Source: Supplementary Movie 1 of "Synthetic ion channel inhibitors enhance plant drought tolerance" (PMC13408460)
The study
The authors work with two synthetic compounds, NS5806 and its analog UA49, selected as inhibitors of plant voltage-dependent potassium channels, and test what they do to stomata, guard cell ions and drought responses in Arabidopsis thaliana.

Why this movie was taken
It is the mock control of a set of three; the other two movies show NS5806 and UA49. Strips of abaxial leaf epidermis, kept under light for 3 h beforehand to open the stomata, received 0.2% DMSO (solvent only) at 0 s. Guard cells express the cytosolic FRET calcium sensor NES-YC3.6. False colour shows the cpVenus/CFP ratio, which is higher when calcium is higher. The supplement describes a black (low) to white (high) scale, but the frames look dark purple to yellow, so the exact colour mapping is unsure. Single cropped panel; printed clock from -600 to 600 s, one frame every 5 s, 241 frames. The supplement gives a 20 µm scale bar.

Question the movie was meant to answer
How does the cytosolic calcium signal in guard cells behave over time before and after solvent alone is added?

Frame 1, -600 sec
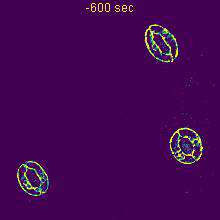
Three stomata lie in the epidermal strip, each a pair of kidney-shaped guard cells joined at their ends around a pore. From other work, light activates proton pumps that hyperpolarise the guard cell membrane and drive potassium uptake. Water follows, and the swollen cells bow apart. Closure reverses this through anion and potassium efflux, and cytosolic calcium is one of the signals that promotes it, often as repeated transients. Calcium binding to YC3.6 increases energy transfer from CFP to cpVenus, so the ratio follows calcium in the cytosol. This strip will receive only DMSO, to show how much calcium changes spontaneously or through handling and solvent, the reference for NS5806 and UA49.

Ten minutes before addition, the guard cells are bowed around wide central openings, as expected of turgid cells after light. The sensor signal forms a thin rim along the outer and pore-facing sides, with small patches midway along some cells. This fits cytosol pressed against the wall by a large vacuole, with the patches probably cytoplasm around nuclei or plastids. The dark interiors therefore probably lack sensor rather than calcium. The bright rims alone cannot establish high calcium, because edge processing may contribute and the scale is uncertain. One frame cannot distinguish rest from a transient.

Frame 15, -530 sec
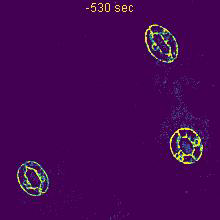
The guard cells hold steady before any addition: all three stomata keep their shape and open pores over 70 s, so they show no visible loss of turgor. No guard cell pair shows a clear calcium spike and recovery. The rounder stoma's rim looks slightly stronger by the end, which could be a small calcium rise, but a focus change affecting the edges would look much the same.

Inside the cells, the cytoplasm keeps rearranging. A ring sharpens in one guard cell of the rounder stoma and another in the uppermost one, where a strand crossing the opposite cell appears and then shifts. Because NES keeps the sensor out of the nucleus, a ring could be cytosol around a nucleus, though a plastid or small vacuole is also possible. Streaming or slight focus drift could produce these changes without any change in calcium.

Faint speckle gradually builds over the epidermis between the two nearer stomata. It lies outside the guard cells and is probably ratio noise from weak fluorescence, not a calcium wave.

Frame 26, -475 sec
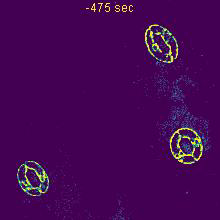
The guard cells remain near baseline, with all three stomata keeping their outline and open pore for another 55 s, so they show no visible turgor loss. One cell probably makes a small calcium rise: in the lone stoma, set apart from the other two, the guard cell facing the others gains signal in its cytoplasm and rim from about -525 s, peaks at -515 s roughly half above its resting level, and falls back by -505 s. The other cells do not follow, so a local event is likely, but it is weak, and cytoplasm moving into focus could look the same. The possible rise in the rounder stoma has not grown into a transient, which weakens the calcium reading of that change, although thin, nearly saturated rims could hide a small shift.

Cytoplasm continues to rearrange locally. The ring beside the rounder stoma's pore breaks into an irregular patch by about -510 s and stays that way, while the ring in the uppermost stoma persists. A moving organelle or cytoplasmic strand, or slight focus drift, would explain this better than a calcium signal spreading through the cell.

The epidermal speckle strengthens slowly and also appears near the lower edge of the strip. Similar speckle inside the rounder stoma's pore, where there is no cytosol, supports weak-signal ratio noise, perhaps growing with bleaching or focus drift.

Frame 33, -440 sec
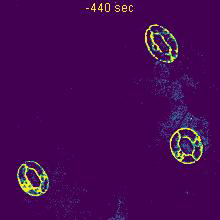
One guard cell of the lone stoma, the one set apart from the other two, probably begins a spontaneous calcium rise, well before any solvent arrives. Its signal fluctuates at baseline until about -450 s and is perhaps slightly stronger at -445 s. By -440 s the ratio has jumped along its outer rim and through the cytoplasm toward one end of the cell. The sister cell's outer rim changes much less, as expected if each guard cell controls its own calcium. The other two stomata show no comparable rise, which argues against a field-wide focus or lamp change.

From other work, such spontaneous transients often follow membrane hyperpolarisation, with calcium entering through plasma membrane channels and stores possibly adding more. The movie cannot show the source here. A local focus shift or cytoplasm moving into the plane remains possible, and a later fall would support a transient.

The pore stays open and the outline unchanged, so this rise has not yet been followed by visible turgor loss.

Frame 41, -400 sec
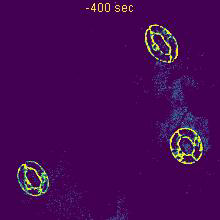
The lone stoma's guard cell facing away from the other two brings its calcium back down in two steps, which supports reading the -440 s jump as a spontaneous transient. The signal falls from -435 s but is still about a third above rest at -420 s, as the outer rim dims and the strong patch toward one end of the cell breaks up. It then rises again to a clear second peak at -410 s, lower than the first, and returns to its resting level at -400 s. The whole episode lasts about 40 s, so entry or release probably resumed before removal was complete.

Calcium pumps and exchangers probably drive the falls by moving calcium into the vacuole, ER and apoplast, with reduced entry also likely; the ratio cannot separate these. Cytoplasm moving out of focus could contribute, since the patch also changes shape.

The sister cell and the other two stomata show no matching rise and fall, so this remains a local event. All pores stay open with unchanged outlines, so one short, double-peaked transient causes no visible turgor loss within 40 s.

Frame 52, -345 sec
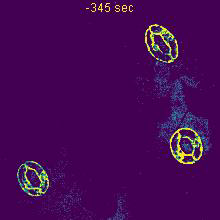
The guard cells settle back to baseline, and the lone stoma does not repeat its transient. Its active cell shows only low flicker through -345 s, and its rims end slightly weaker than at -400 s. The earlier rise therefore looks like an isolated event rather than the start of a regular oscillation, at least over this minute.

In the uppermost stoma, the cytoplasm near one end of a guard cell strengthens at -345 s, while the ring in its sister cell becomes fainter than at -400 s. The rounder stoma's rim also looks somewhat thicker. These could be small calcium rises, but cytoplasmic movement or slight focus drift could explain them, and the next frames must show whether they grow.

The epidermal speckle keeps a fixed, branching shape with no advancing front. It probably follows weakly fluorescent pavement cells or underlying tissue, which further argues against a calcium wave. All pores stay open, with no visible turgor loss.

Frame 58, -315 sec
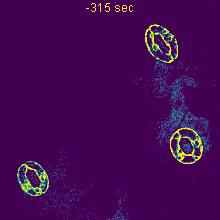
The guard cells stay near baseline, but one of the small rises noted at -345 s lasts longer than flicker. In the rounder stoma, the guard cell nearer the lone stoma keeps its rim and pore-side cytoplasm nearly a fifth above their earlier level until -325 s, then falls back by -315 s. Its sister does not change, which argues against a focus shift of the whole stoma. A weak calcium rise confined to that cell would fit, but its cytoplasm also thickens beside the pore, so movement could explain it too. In the uppermost stoma, the strong cytoplasmic patch fades by about -335 s and breaks into small ring-like pieces, while the sister cell's ring becomes clear again, which fits streaming around organelles or small vacuoles.

The lone stoma may be starting another small rise. In the guard cell facing away from the other two stomata, the rim and the cytoplasm toward one end strengthen from about -325 s and are strongest at -315 s, with less change in the sister cell. If this continues, calcium entry could be resuming in that cell alone; for now it is only modestly above flicker, and cytoplasm shifting into focus could produce it.

All pores remain open with unchanged outlines, so there is still no visible turgor loss before solvent.

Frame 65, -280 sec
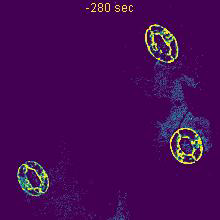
The rise noted at -315 s in the lone stoma, in the guard cell facing away from the other two, develops into a second spontaneous calcium transient, still well before solvent. The ratio holds and then climbs to a peak at -300 s in the cytoplasm toward one end of the cell and along the nearby rim, then drops almost to its resting level within one 5 s interval. A slow climb followed by an abrupt fall fits entry building up gradually in the cell until it is shut off, although cytoplasm shifting out of focus could sharpen the drop. By -280 s that region still carries a diffuse, intermediate signal, suggesting that sensor-filled cytoplasm stayed in view while its calcium fell.

The sister cell and other stomata show no matching peak, so entry or release was probably triggered within this cell. The earlier view that the -440 s transient was isolated now needs revising: calcium rises recur in this stoma about 140 s apart, although two events do not establish a regular oscillation.

In the other stomata, inner patches and rings only rearrange. All pores stay open, so these brief transients have not produced visible turgor loss.

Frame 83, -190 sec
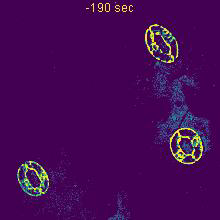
The guard cells return to a quiet baseline, and the lone stoma shows no third transient. In its active cell, the diffuse signal left after the -300 s peak thins into scattered patches by -190 s, while the sister cell only flickers. This fits calcium being cleared, although cytoplasm moving out of focus could contribute. The two earlier rises were about 140 s apart, so an equally spaced third would fall near -160 s; this quiet period does not yet test for a rhythm.

In the rounder stoma, the clump beside the pore reshapes and forms a clear ring by -190 s, while its rim stays steady. The ring in the uppermost stoma also persists. Cytoplasm moving around organelles, or slight focus drift, explains this better than calcium signalling.

The epidermal speckle keeps its shape and no longer clearly strengthens, so progressive bleaching now looks a less likely cause. All pores stay open, with no visible turgor loss before solvent.

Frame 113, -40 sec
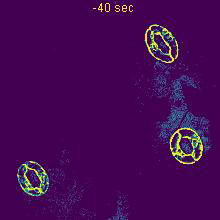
The lone stoma's previously active guard cell, facing away from the other two, makes a third, very brief calcium rise at -170 s, before any solvent. Its rim and cytoplasm strengthen to about half above rest in a single view, most solidly midway along the cell toward its pore side, and are back at baseline 5 s later. The sister cell and the other stomata do not change at that moment, so a field-wide focus or lamp change is unlikely, though cytoplasm passing briefly through focus cannot be excluded. The peak comes 130 s after the one at -300 s, close to the earlier 140 s gap, so a loose rhythm is possible in this cell. For the rest of the period up to -40 s it only flickers.

Cytoplasm keeps moving inside the cells. In the rounder stoma, the ring in the guard cell nearer the lone stoma collapses into a clump by about -115 s, then a short strand, while the ring in its sister persists. The pore-facing rim of the uppermost stoma becomes more continuous as the patch near one end disappears. Streaming or slight focus drift fits better than calcium signalling, because the outer rims barely change.

All pores remain open, so turgor appears maintained. The reference before DMSO is therefore mostly quiet, with occasional single-cell transients.

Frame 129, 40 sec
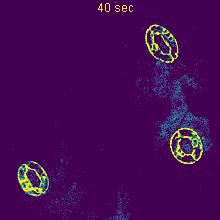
The lone stoma's guard cell facing away from the other two, the cell that peaked before solvent, starts a new calcium rise shortly after solvent addition. It stays near baseline through 30 s, is slightly stronger at 35 s, and by 40 s the ratio is high along its outer rim and through much of its cytoplasm, most strongly in the half where the earlier peaks were strongest. Its last peak was at -170 s, so the 130-140 s spacing of its earlier rises has not continued.

The sister cell strengthens first, at 25 s, when its rim and the cytoplasm near one junction rise about a third above rest for a single view. By 40 s it is quiet again, so the two cells do not rise together. A signal passing from one to the other is possible, but the sister had a slightly smaller flicker at -5 s, before solvent.

DMSO or the disturbance of adding it could have triggered this, but the other two stomata show no matching rise and this stoma already produced transients untreated. A spontaneous event is therefore more likely, though one occurrence cannot exclude a trigger. Cytoplasm shifting into focus could contribute; a later fall would support a transient.

Elsewhere, inner rings and strands only rearrange. All pores stay open, so solvent causes no visible turgor loss within 40 s.

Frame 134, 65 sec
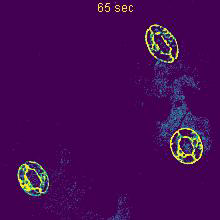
The lone stoma's active guard cell, facing away from the other two, reaches its strongest calcium peak so far and then settles at a lower but still raised level. The ratio peaks at about 45 s, nearly doubling the cell's displayed signal, when the cytoplasm toward one end is strongest and most continuous. It stays high at 50 s, drops by 55 s, and then holds at about one and a half times rest through 65 s, with separate patches and a weaker outer rim. Removal has therefore cut into the rise without restoring baseline, and continued entry or release probably balances it, although cytoplasm shifting out of focus could add to the fall.

The sister cell changes by no more than flicker. The other stomata show no matching transient; their inner rings only break up and rearrange. DMSO therefore causes no shared calcium response within 65 s. The resemblance to this cell's earlier events favours spontaneous activity, though a cell-specific trigger remains possible. All pores stay open, with no visible turgor loss.

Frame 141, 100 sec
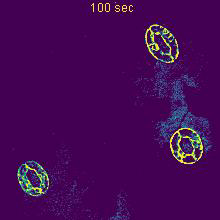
The lone stoma's active guard cell raises its calcium again before finally recovering, so its episode after solvent has at least two peaks. The signal holds at about one and a half times rest through 70 s, rises to a second peak at 75 s, 30 s after the first, and makes a smaller bump at 85 s. The cytoplasm toward one end is strongest at 75 s, breaks into patches at 80 s and weakens to a diffuse, intermediate signal by 100 s, while the outer rim also dims. Because sensor-filled cytoplasm remains in view, falling calcium explains this better than cytoplasm leaving focus.

Renewed entry or release probably briefly outpaced removal. The -440 s episode before solvent also had a second peak about 30 s after the first, so this pattern is not new, but this one is larger and longer, about 60 s against 40 s. A modest DMSO or handling effect on this cell therefore remains possible. The sister cell changes much less, and the other stomata show no matching rise, only sharper inner rings in the uppermost one. All pores stay open, so even this longer signal has produced no visible turgor loss by 100 s.

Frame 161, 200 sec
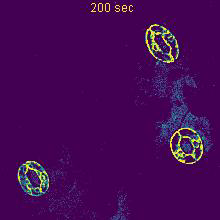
The lone stoma's active guard cell, facing away from the other two, finishes its long episode and is back at baseline by about 105 s, so that signal does not become sustained or spread. It ends with only a weak, diffuse cytoplasmic signal, as expected if pumps and exchangers have largely restored low calcium, and small changes around 150-165 s are no larger than flicker.

The sister cell, facing the other stomata, now probably makes a short calcium transient of its own. Its outer rim and the cytoplasm near one junction between the two cells strengthen at 130 s, about 40% above rest overall, stay raised at 135 s and are back to baseline by 140-145 s. Around 195-200 s the same cell strengthens again. The active cell is quiet both times, so calcium entry or release probably starts within the sister rather than arriving from its neighbour. Cytoplasm moving into focus near the junction could contribute.

The other two stomata still show no matching response. In the rounder stoma, clumps beside the pore loosen and re-form while the outer rim stays steady, which fits streaming or slight focus drift. All pores remain open, so neither DMSO nor the transients have caused visible turgor loss by 200 s.

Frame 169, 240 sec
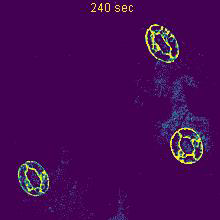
The lone stoma's sister guard cell, facing the other two stomata, makes a clear calcium transient that peaks at 205 s. The rise already under way at 200 s reaches about 1.7 times rest, with the strongest signal in the cytoplasm and rim near one junction of the pair, where its 130 s rise was also centred. It falls by 210 s and is close to baseline by 215 s; a much smaller strengthening at 230 s is near flicker. The active cell, facing away from the other two, stays at rest with a weak, patchy cytoplasmic signal throughout. This supports each guard cell controlling its own calcium. The active cell's main peaks, at about -440, -300, -170 and 45 s, began near-regularly but then spaced out, which fits sporadic activity better than a steady rhythm.

In the uppermost stoma, the ring in one guard cell tightens into a clump by 220 s and loosens again, while the sister's outer rim becomes broken near one end by 240 s. Streaming or slight focus drift is more likely than a calcium change, because the rest of the rim holds steady. The rounder stoma's inner patches only reshape. All pores stay open, so there is still no visible turgor loss four minutes after solvent.

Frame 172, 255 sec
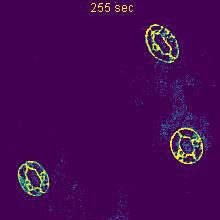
The lone stoma's active guard cell, facing away from the other two, probably begins another calcium rise. Between 245 and 255 s its outer rim and the diffuse cytoplasm along its outer side strengthen together, bringing the cell about a third above its 245 s level, while the sister cell changes little and the other stomata do not rise. This is still far weaker than at 40 s, and cytoplasm moving into focus could contribute, so a further climb and fall would be needed to call it a transient.

In the uppermost stoma, the clumped cytoplasm beside the pore opens into a clear ring by 250 s, probably by streaming around an organelle or through slight focus drift.

The epidermal speckle fades over these 15 s, both between the two nearer stomata and near the lower edge of the strip. Such a shared loss without an advancing front fits weak-signal noise changing with focus or background better than calcium falling in the epidermis, and argues further against progressive bleaching. All pores stay open.

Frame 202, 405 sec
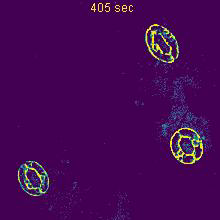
The lone stoma's active guard cell, facing away from the other two, produces two more brief calcium transients between 255 and 405 s. The rise under way at 255 s peaks at 260 s, about half above rest, and is over by 270 s. A second one builds from 330 s, peaks at 340-345 s at about 1.7 times rest, with strong cytoplasm toward one end and a bright outer rim, and fades by about 360 s. The sister cell stays low at both peaks, apart from a weak, longer strengthening around 280-305 s, and the other stomata show no matching peaks. Spontaneous single-cell calcium rises therefore continue several minutes after solvent, but none is sustained. By 405 s the active cell's outer rim is dim and only small patches remain.

In the uppermost stoma, the guard cell with the ring strengthens by about a quarter from 385 s and remains raised at 405 s, in its outer rim as well as beside the pore, while the ring collapses into a strand. This could be a weak calcium rise, but thickening pore-side cytoplasm could explain much of it. In the rounder stoma, the dense clump in the guard cell nearer the lone stoma loosens into small rings and the sister cell's ring blurs and re-forms, while the outer rims stay steady, which fits streaming or slight focus drift.

Epidermal speckle persists without a moving front. All pores stay open, so there is still no visible turgor loss nearly seven minutes after DMSO.

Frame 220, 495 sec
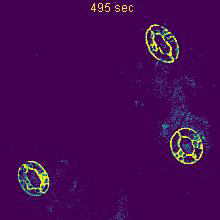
The sister guard cell of the lone stoma, the one facing the other two stomata, probably begins another calcium transient, about eight minutes after solvent. It stays near baseline through 485 s, apart from a small rise at 440-445 s, and is already stronger at 490 s. By 495 s the ratio is high along its outer rim, and the patches midway along the cell have joined into one strong region. Its 130 and 205 s rises were strongest near one junction of the pair instead, so calcium need not rise first in the same part of this cell each time. The previously active cell stays weak and diffuse, apart from a stronger patch where the two cells meet at one end.

Calcium entry or release has therefore probably started within this sister cell alone. The lack of a matching rise in the other stomata favours spontaneous activity over a shared DMSO response. Cytoplasm moving into focus could contribute, and a later fall would support a transient.

In the uppermost stoma, the guard cell with the ring, modestly raised since 385 s, returns to baseline by about 445 s. Elsewhere, inner rings and strands only reshape. All pores stay open, with no visible turgor loss.

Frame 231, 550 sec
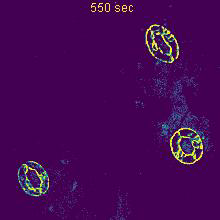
The lone stoma's sister guard cell, facing the other two stomata, brings its calcium back down, which supports reading the 495 s rise as a transient. The strong region midway along the cell shrinks by 500 s, partly recovers at 505 s, and is only scattered patches by 515 s, while the outer rim dims. The whole rise lasts about 20 s. Weaker cytoplasm stays visible through 550 s, so falling calcium, probably through pumps and exchangers, explains this better than cytoplasm leaving focus.

The previously active cell may strengthen a little along its outer rim around 520-530 s and then weaken, too slightly to count as a response to its neighbour. Both cells of this stoma produce transients, apparently without firing together.

In the other stomata, cytoplasm only reshapes, with clear rings forming beside both pores while the outer rims hold steady. All pores stay open, so this transient causes no visible turgor loss within 55 s.

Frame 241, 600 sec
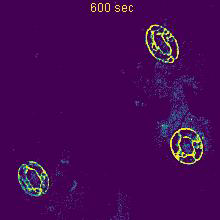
The guard cells end the recording near baseline, with no new calcium transient in any stoma between 550 and 600 s. In the lone stoma, the cell facing away from the other two shows a slightly stronger outer rim and diffuse cytoplasm near one end at 600 s, but this is within flicker. Its sister stays patchy and does not repeat the 495 s rise.

Cytoplasm keeps rearranging in the other stomata: the ring beside the uppermost pore breaks up while a small one appears where its guard cells meet, and the rounder stoma's ring closes into a clump. Steady outer rims again favour streaming or slight focus drift.

Over ten minutes, DMSO caused no shared or sustained calcium rise. In the lone stoma, the cell facing away from the other two shows three episodes before solvent and three after, so sporadic single-cell activity probably explains most of them. Its sister is less easy to judge, with one weak rise before solvent but clear ones at 130, 205 and 495 s after it. A solvent or handling effect on that cell, or on the long 40-95 s episode, remains possible. Nearly saturated rims could hide small rises in the other stomata. All pores stay open, so no turgor loss is visible.

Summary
Light-opened guard cells hold their pores open by turgor. Cytosolic calcium can promote closure by activating anion efflux and restraining potassium uptake (known from other work, not measured here). Calcium enters from outside and is released from stores such as the ER (PMC13150291), and pumps and exchangers remove it; YC3.6 reports the balance.

Six guard cells in three stomata mostly stayed near baseline for 20 minutes. The exception was the lone stoma. Its guard cell facing away from the other two stomata probably had brief transients at about -440 s (with a second peak at -410 s), -300 s and -170 s, before solvent. After DMSO at 0 s, it rose from 35-40 s, peaked at about 45 s and again at 75 s, and was back near baseline by 105 s; shorter transients followed at 260 and 345 s. Its sister cell had one weak rise before solvent, near -515 s, and after it a small one at 25 s and clearer ones at 130, 205 and 495 s. The other two stomata showed no clear transient, only rearranging cytoplasm and a few modest rises of about a fifth to a quarter that movement could explain. All pores stayed open and none narrowed measurably, so no turgor loss was visible by 600 s.

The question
Guard cell calcium stays mostly near baseline before and after DMSO, with sporadic transients confined to single cells of one stoma. Solvent produces no shared, sustained or spreading rise. The companion movies with NS5806 and UA49 show what such a rise looks like: most of their stomata become broadly and lastingly stronger within a few minutes of addition, so this display would have revealed a comparable response. One cell was active three times before DMSO and three times after, and the other stomata did not respond, so spontaneous activity is more likely. The long, double-peaked 40-95 s episode and the sister cell's mostly later activity leave a solvent or handling effect possible.

The movie answers the question partly. It shows three stomata without measured ratios, the scale is uncertain, and nearly saturated rims could hide small rises.

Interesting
Sister guard cells of the lone stoma fire separately: one peaked at 45, 260 and 345 s, the other at 130, 205 and 495 s, and neither followed the other consistently. This could mean that each cell sets its own calcium threshold. Other work with this sensor found that guard cells of already open stomata do not show the spontaneous transients of freshly peeled strips (PMC9313475), so why this pair was active is open. I am fairly confident of the separate timing, but not of its generality. Ratio traces from many sister pairs, scored for synchrony, would test it.

The active cell's signal was strongest toward one end in its larger rises, but that end was also stronger at rest, and relative to rest it did not rise consistently more. Thicker cytoplasm there is therefore a better explanation than clustered channels. The sister rose mainly near one junction at 130 and 205 s but midway along the cell at 495 s, so its site may vary. Confidence is low to moderate. Fast confocal ratio imaging, with extracellular calcium chelated or entry channels blocked, could locate the source.

Calcium transients left the pore visibly open, even after the 40-95 s episode. Short or single-cell signals may be too weak to drive closure, or closure may be slower than this recording. In other work, phosphatases keep spontaneous calcium rises from activating the anion channel SLAC1 unless abscisic acid is present (PMC4507714), which could apply here. I am confident there was no obvious closure, but not why. Measuring aperture for longer while imposing calcium pulses of different length and number, with and without abscisic acid, would separate these explanations.

